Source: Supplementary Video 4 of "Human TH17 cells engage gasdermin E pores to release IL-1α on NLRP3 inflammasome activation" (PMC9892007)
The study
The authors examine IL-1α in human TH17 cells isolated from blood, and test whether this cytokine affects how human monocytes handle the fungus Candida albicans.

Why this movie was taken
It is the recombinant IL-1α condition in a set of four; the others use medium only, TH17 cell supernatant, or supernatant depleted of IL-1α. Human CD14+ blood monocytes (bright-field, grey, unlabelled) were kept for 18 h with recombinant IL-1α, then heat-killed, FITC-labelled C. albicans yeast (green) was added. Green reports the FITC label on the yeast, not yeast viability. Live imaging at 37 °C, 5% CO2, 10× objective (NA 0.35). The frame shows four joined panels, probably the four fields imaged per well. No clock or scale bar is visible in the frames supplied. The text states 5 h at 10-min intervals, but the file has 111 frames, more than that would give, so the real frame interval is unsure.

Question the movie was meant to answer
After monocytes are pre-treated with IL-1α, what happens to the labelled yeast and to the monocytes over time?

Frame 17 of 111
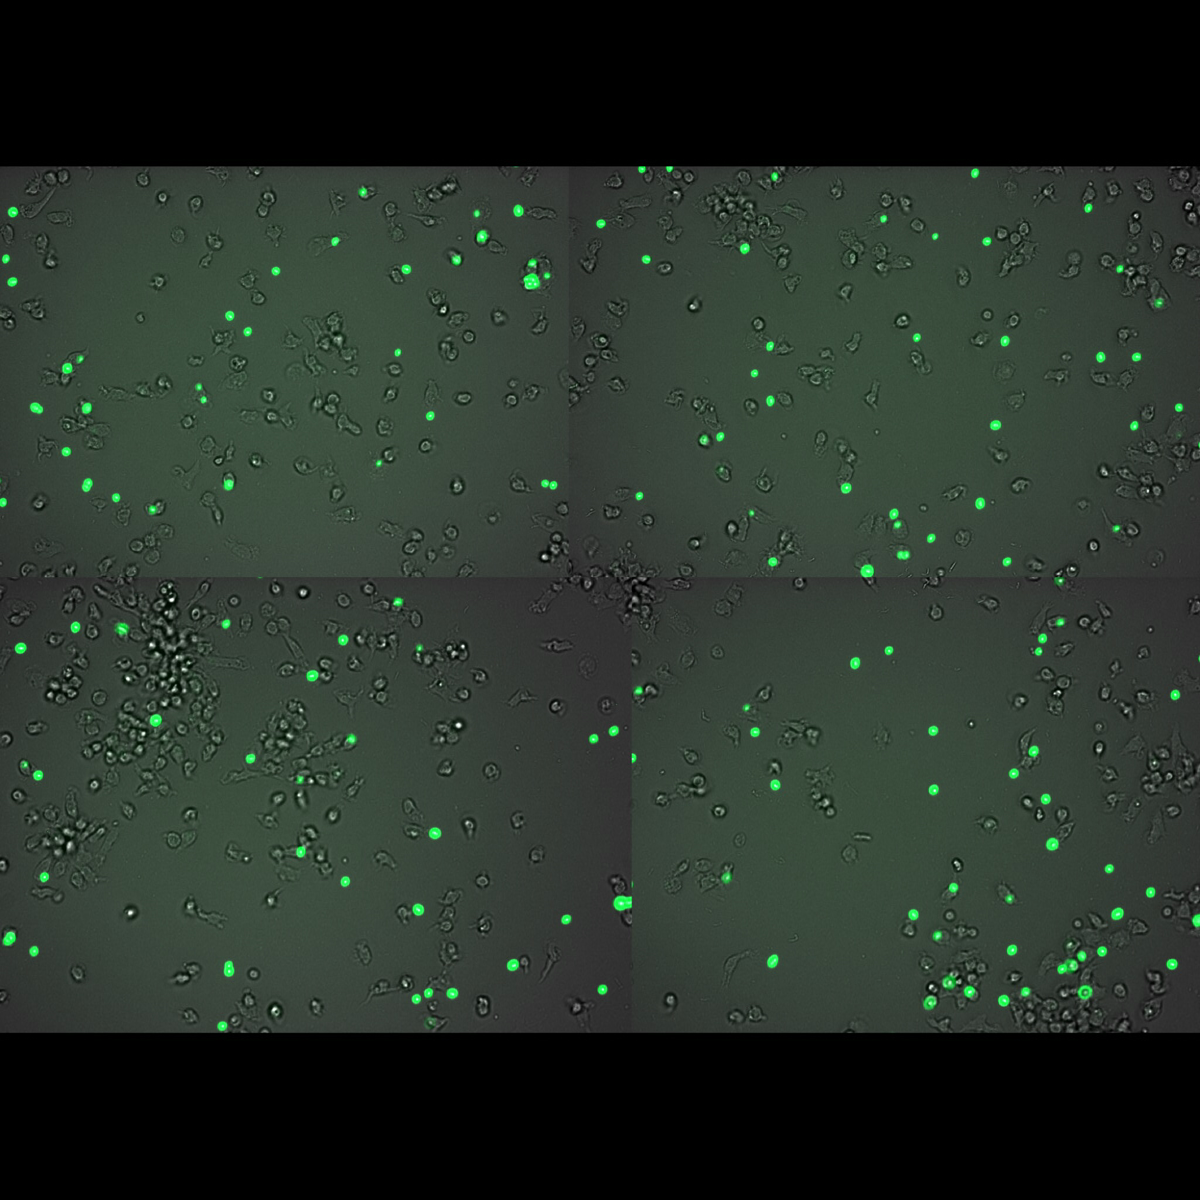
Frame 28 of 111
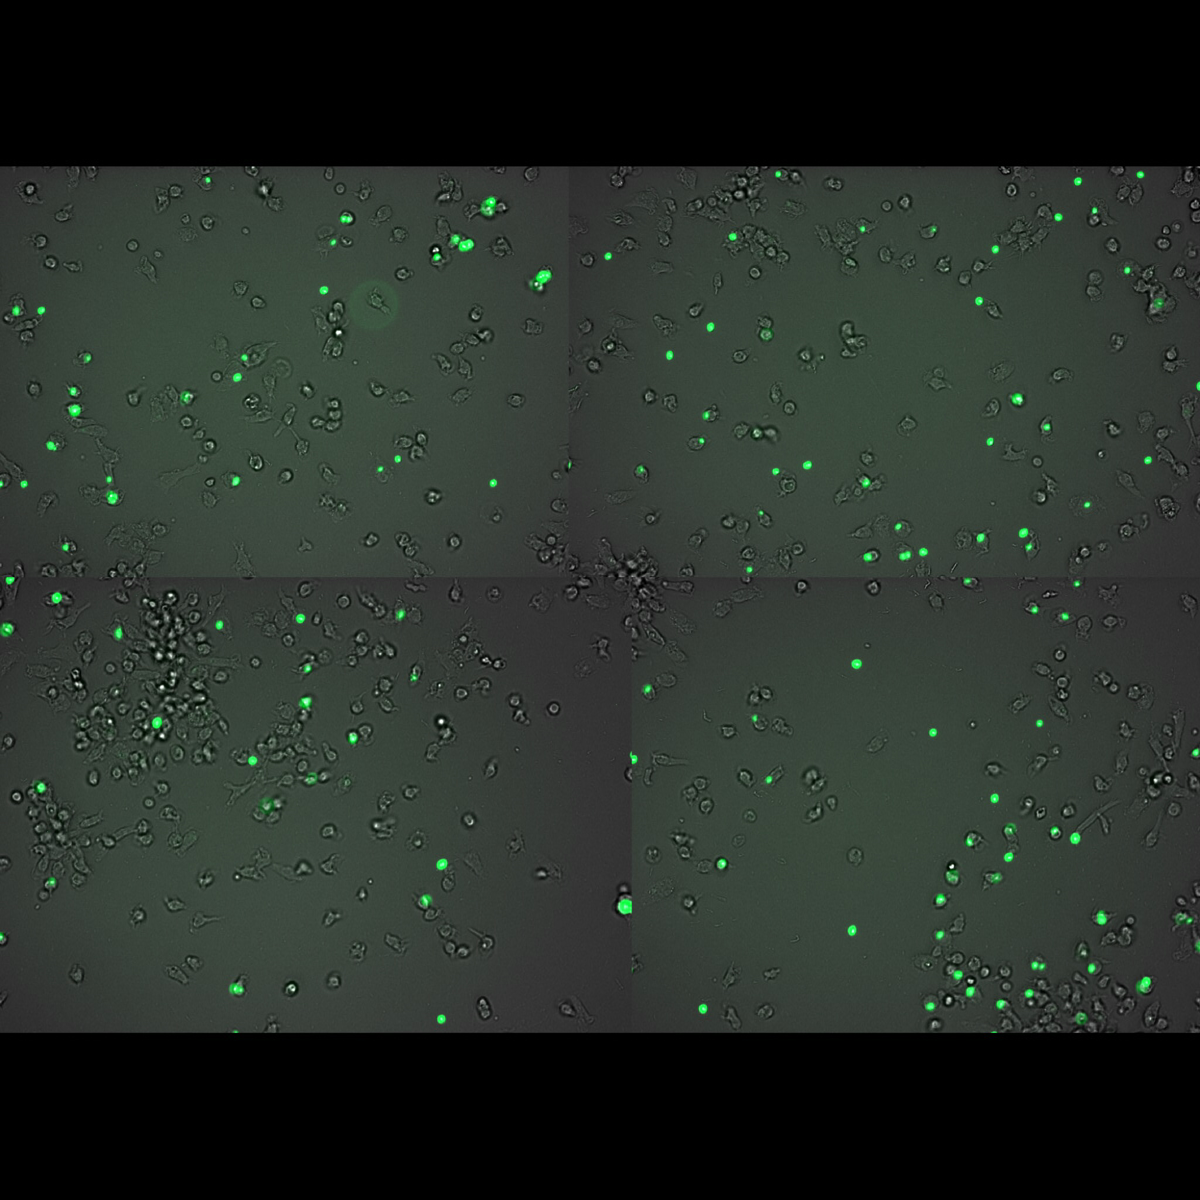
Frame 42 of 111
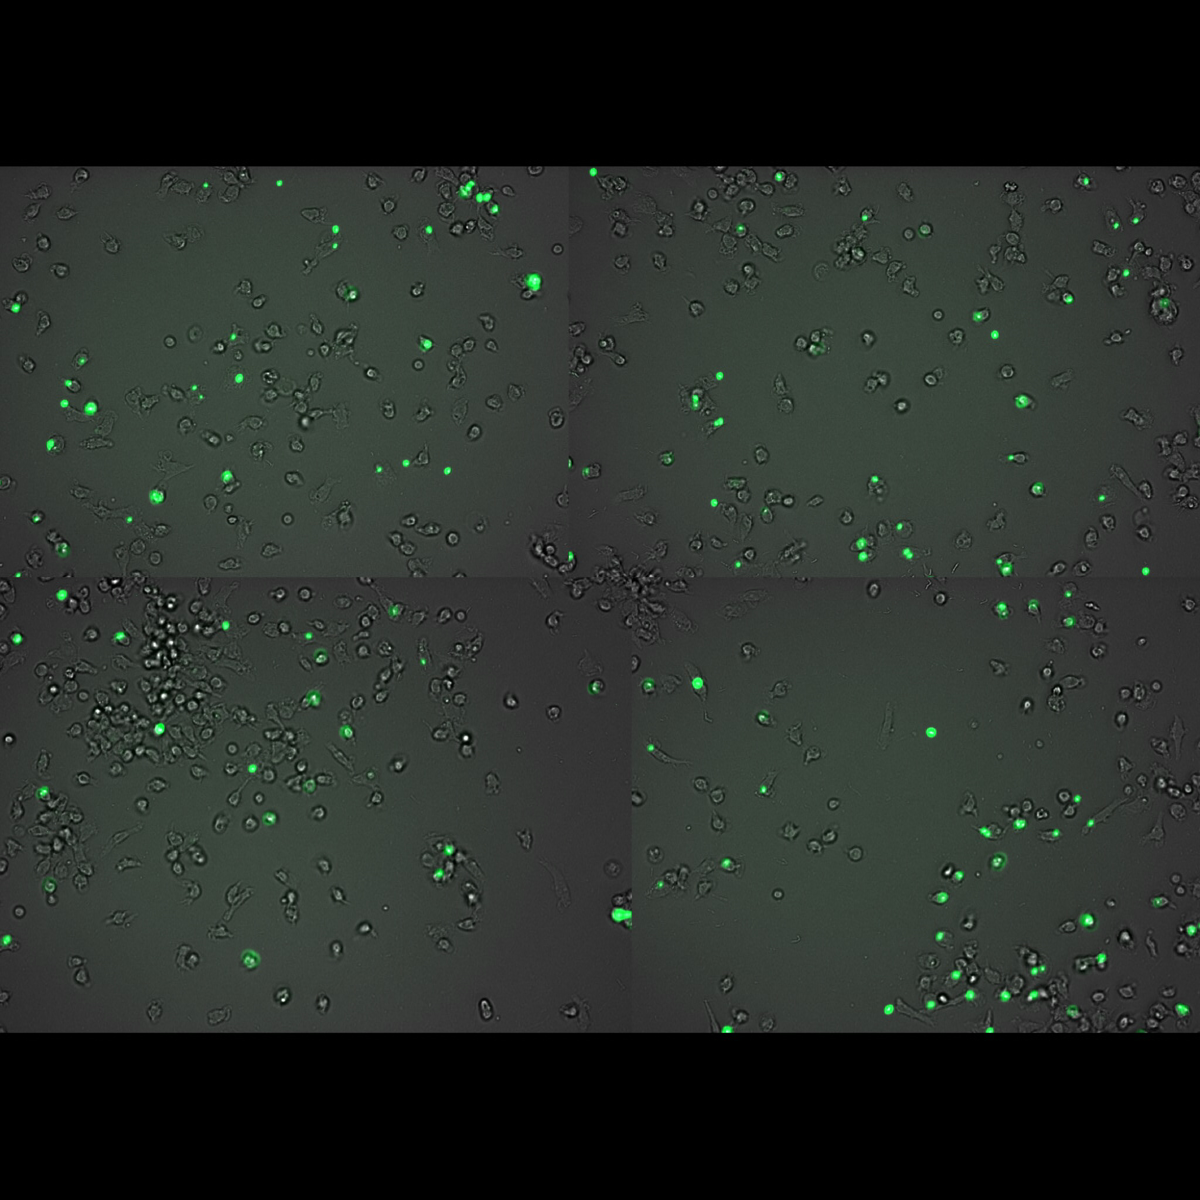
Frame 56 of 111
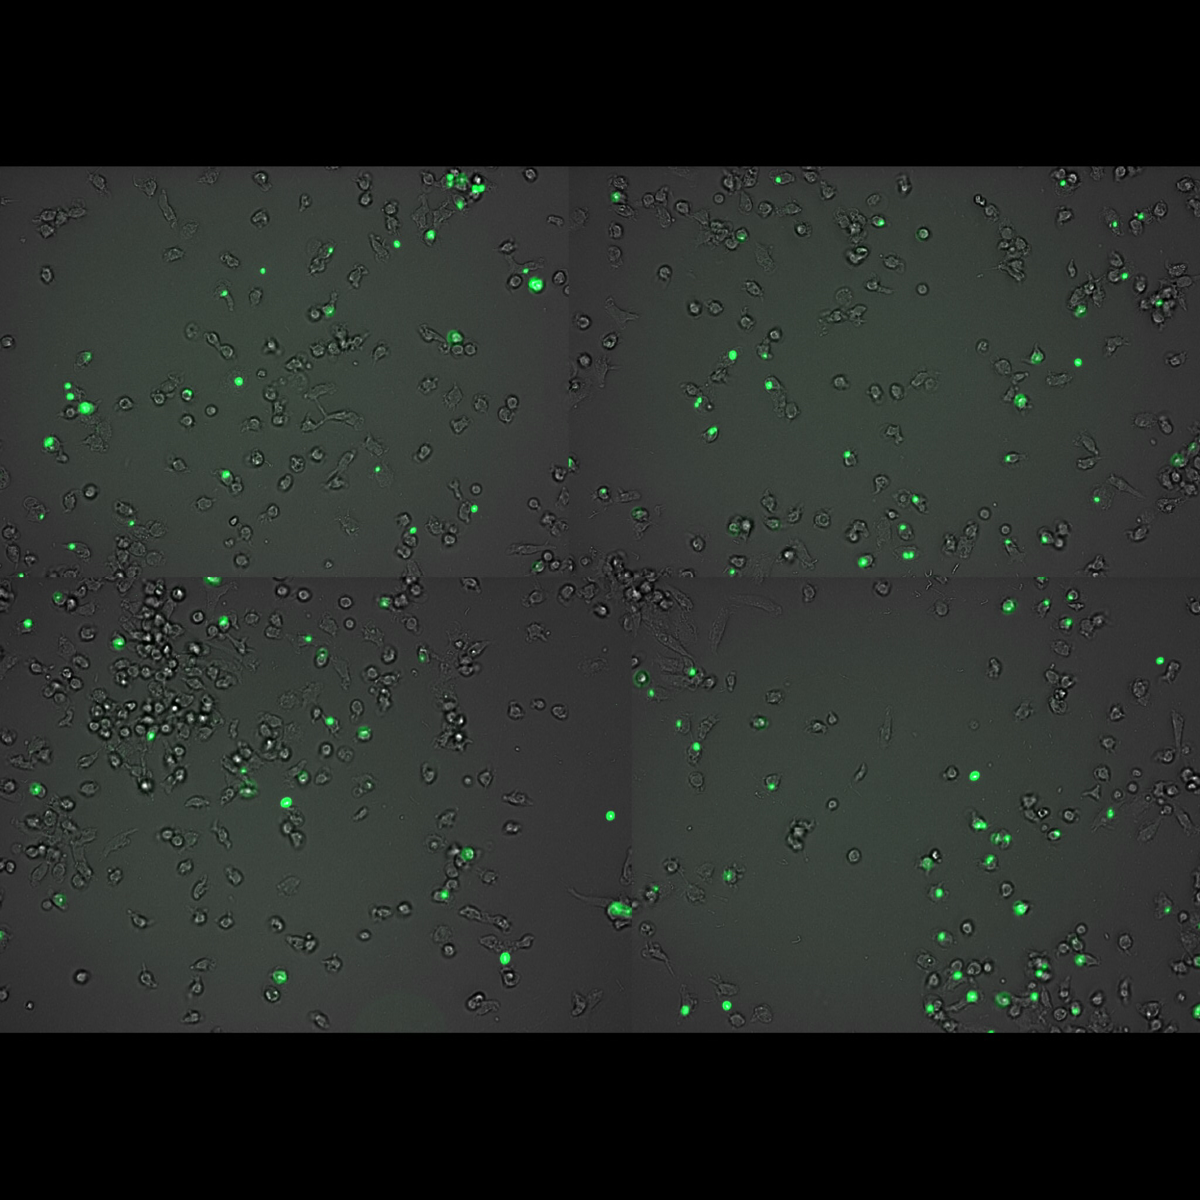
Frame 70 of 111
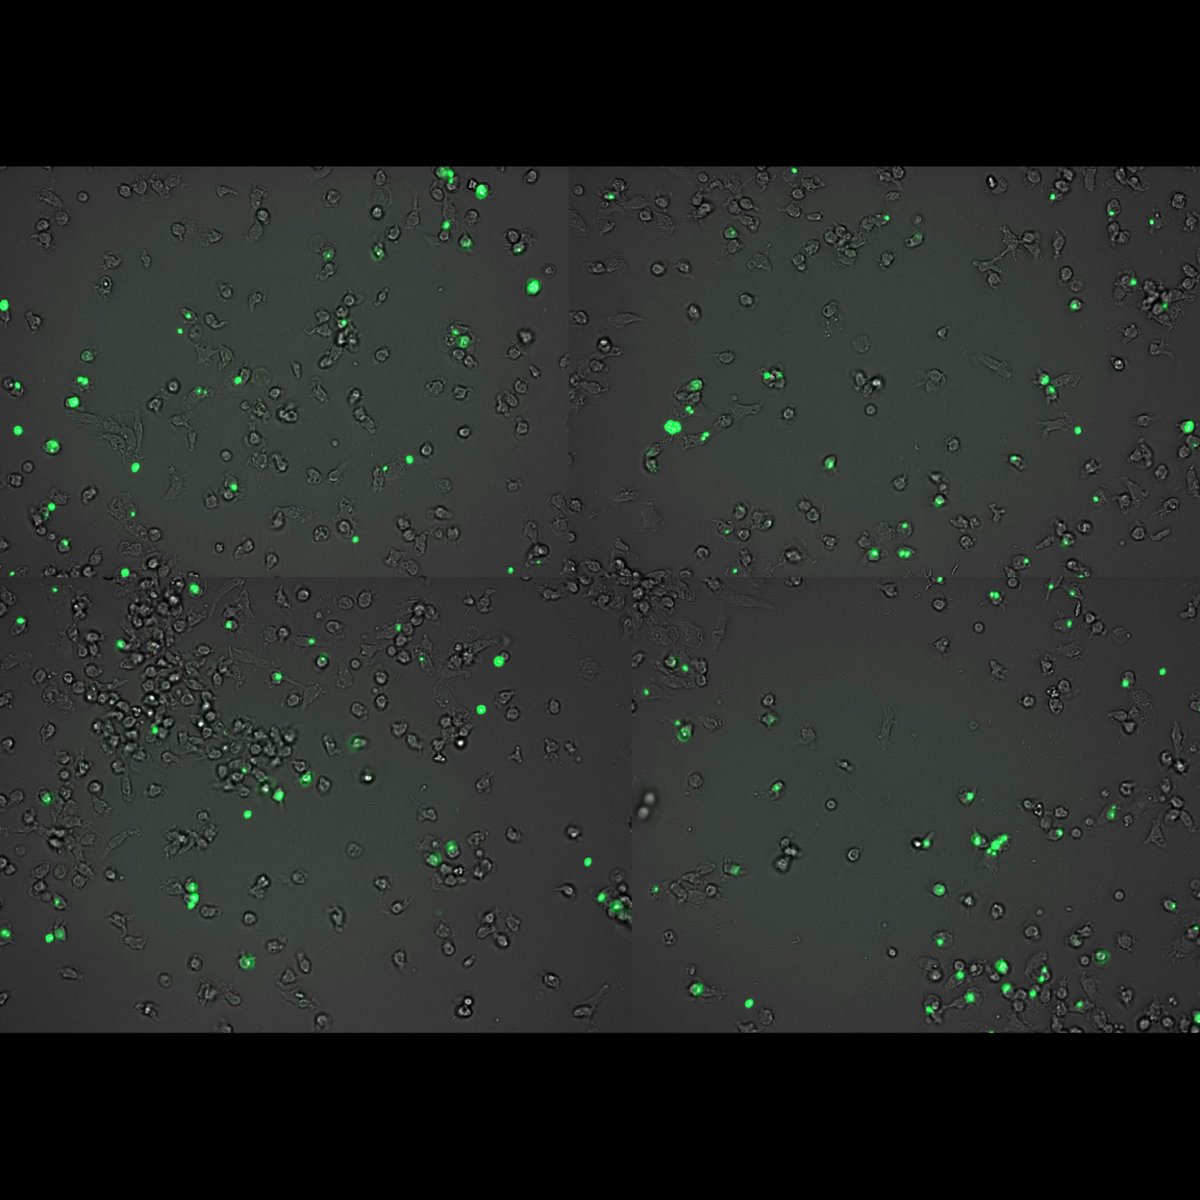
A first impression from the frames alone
A large yeast clump loses almost all its FITC after monocytes reach it, leaving a large rounded body. Seen: a bright clump is parked at the field edge by about frame 16-19 and stays bright through 48. Around frame 51 it turns irregular and cells lie against it; at 54-57 a monocyte with a very long process points at it. Its FITC is patchier and weaker at 60-73. From about 82 a conspicuous round, thick-rimmed body, wider than neighbouring monocytes, sits there with only weak FITC inside. By 89-101 almost no FITC is visible and the body is still there. A fixed clump near the right edge of the upper-left field stays bright meanwhile. Known: FITC dims in acid, and monocytes can form multinucleated giant cells. Inference: this is the nearest thing in the movie to complete prey processing, and goes against the notes' reading that large clumps mostly stay bright. One very large or fused phagocyte, or several cells tightly wrapped round the clump, could have acidified, degraded or carried off the yeast. The seam may cut off part of the object, and a rise out of focus could hide FITC.

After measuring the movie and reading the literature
Wrapped yeast clump fades, then slips from view
One clump of green-labelled yeast surrounded by several human monocytes lost at least about half its light while in view, but part of its final near-disappearance is yeast sliding past the cut edge of the image, and the large round body beside it later opens into several cells.

What speaks against the reader's account comes first. The clump lies on a cut edge between two independent fields, so its complete loss cannot be measured, and the large round body later opens into several cells.

A smaller claim remains, based on one clump. It settles at the edge by about frame 18 and has monocytes on it soon after. Between frames 50 and 68 its visible signal falls from 36.9k to 17.2k and its peak from 206 to 133. Its centre does not shift towards the seam, and only 4-13% of the signal lies at the edge. The start is saturated, so the visible fall is a lower bound. Over about the same frames the movie-wide green is flat and one bright reference object holds its signal (22.3k to 21.3k), although that object is not wrapped by cells. At 68-74 a cell brings a further bright yeast.

The dramatic step at 82-90 is mixed. The green centre moves to the edge, the share in the last four columns rises from 7% to 100%, and yeast rings are sliced by the seam. Yet the peak had already dropped from 173 to 85 between 77 and 83, so dimming continues alongside exit. One very dim ring remains inside the heap, the best sign that a single yeast became nearly dark. A green sliver seen later at the seam lies mainly in the other field and is not evidence of return.

In the other movies I followed one hand-picked clump each. The fall was at least 50% in two of three, including the IL-1α-depleted movie (58%), and 40% in medium. Only the TH17-supernatant clump was both wrapped and nearly extinguished within one field, with late blur. Fading is thus not special to IL-1α, and the depleted clump faded with few cells on it, so wrapping is not shown to be the cause.

The mechanism is untested. Acid quenching, label breakdown and defocus all remain open; the ring-radius test was too weak to exclude focus. Known work shows quick acidification around heat-killed C. albicans in mouse macrophages, with FITC used as a pH readout, whereas human monocyte phagosomes were about pH 7.7 over 30 min.

The paper's Fig. 8 plots uptake at 2 h and shows snapshots; I found no fading or clump event in the parts read. I judge this an ordinary loss of FITC from yeast among phagocytes, seen in one clump and exaggerated by a field edge.

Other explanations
Seam or field exit as the whole story: good for 84-90, poor for 50-68 (stable centroid), although the hidden lobe is never seen. About 15%.
Defocus as the heap rises: the bright-field halo at 76-88 favours it; the ring fit gives 4-5 px at 66-73, 6 px at 84 and 4-5 px at 91-107, but several yeasts overlap and the late rings are near noise, so the test is weak. Integrated signal also falls, but the display's black level hides faint tails. About 30% as a major part.
Bleaching or display change: background falls 26 -> 0 and mean signal per object falls in all 4 movies; but 2 of 2 compact reference objects keep most of their signal and late free yeast are bright. About 5-10%.
Yeast carried off by departing cells: no bright departure into the visible left field at 50-68 in the every-second-frame sheet; departure across the seam cannot be excluded. About 10%.
One fused giant cell: the body opens into several cells at 90-107; no nuclear or membrane dye. About 5%.

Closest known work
Nearest: PMC4324242 (opened by word search). Same: killed or FITC-stained C. albicans in phagocytes; heat-killed yeast reached LysoTracker-positive phagosomes in a mean of 2.2 min, and FITC fluorescence was used to read phagosome pH. Differs: mouse macrophages, single yeast. Left as new: only the setting, a small clump surrounded by several human monocytes, n=1 here.
PMC6134096 (opened): FITC-concanavalin A on C. albicans, ratiometric phagosome pH, RAW cells.
PMC6405516 (opened): heat-killed SNARF-labelled Candida in human monocytes; phagosomes about pH 7.7 over 30 min, against simple acid quenching in classical monocytes; M2-like cells acidify.
PMC4813320 (opened): macrophages digest large LDL aggregates in acid contact compartments; different target.
PMC7184738 (opened): neutrophils swarm on Candida clusters, not on scattered yeast; different cell.
PMC4675895 (abstract opening only): IL-4-induced giant cells take large targets; no fusion is shown here.

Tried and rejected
Looking for lost FITC across the seam: adjoining columns and template matching give no overlap between panels (best match 0.39). 
Green sliver at the seam at 100-110 as returning yeast: withdrawn, it lies mainly in the lower-right field. 
Automatic linking of large blobs: found no tracks in Videos 1 and 2 although clumps are visible there, so its negative was not used. 
Hand-started tracking re-centres on bright cores and can include neighbours; the Video 2 start includes two yeast bodies, so its fall is partly a change in what is inside the window. 
Ring radius as a defocus test: too weak to decide.

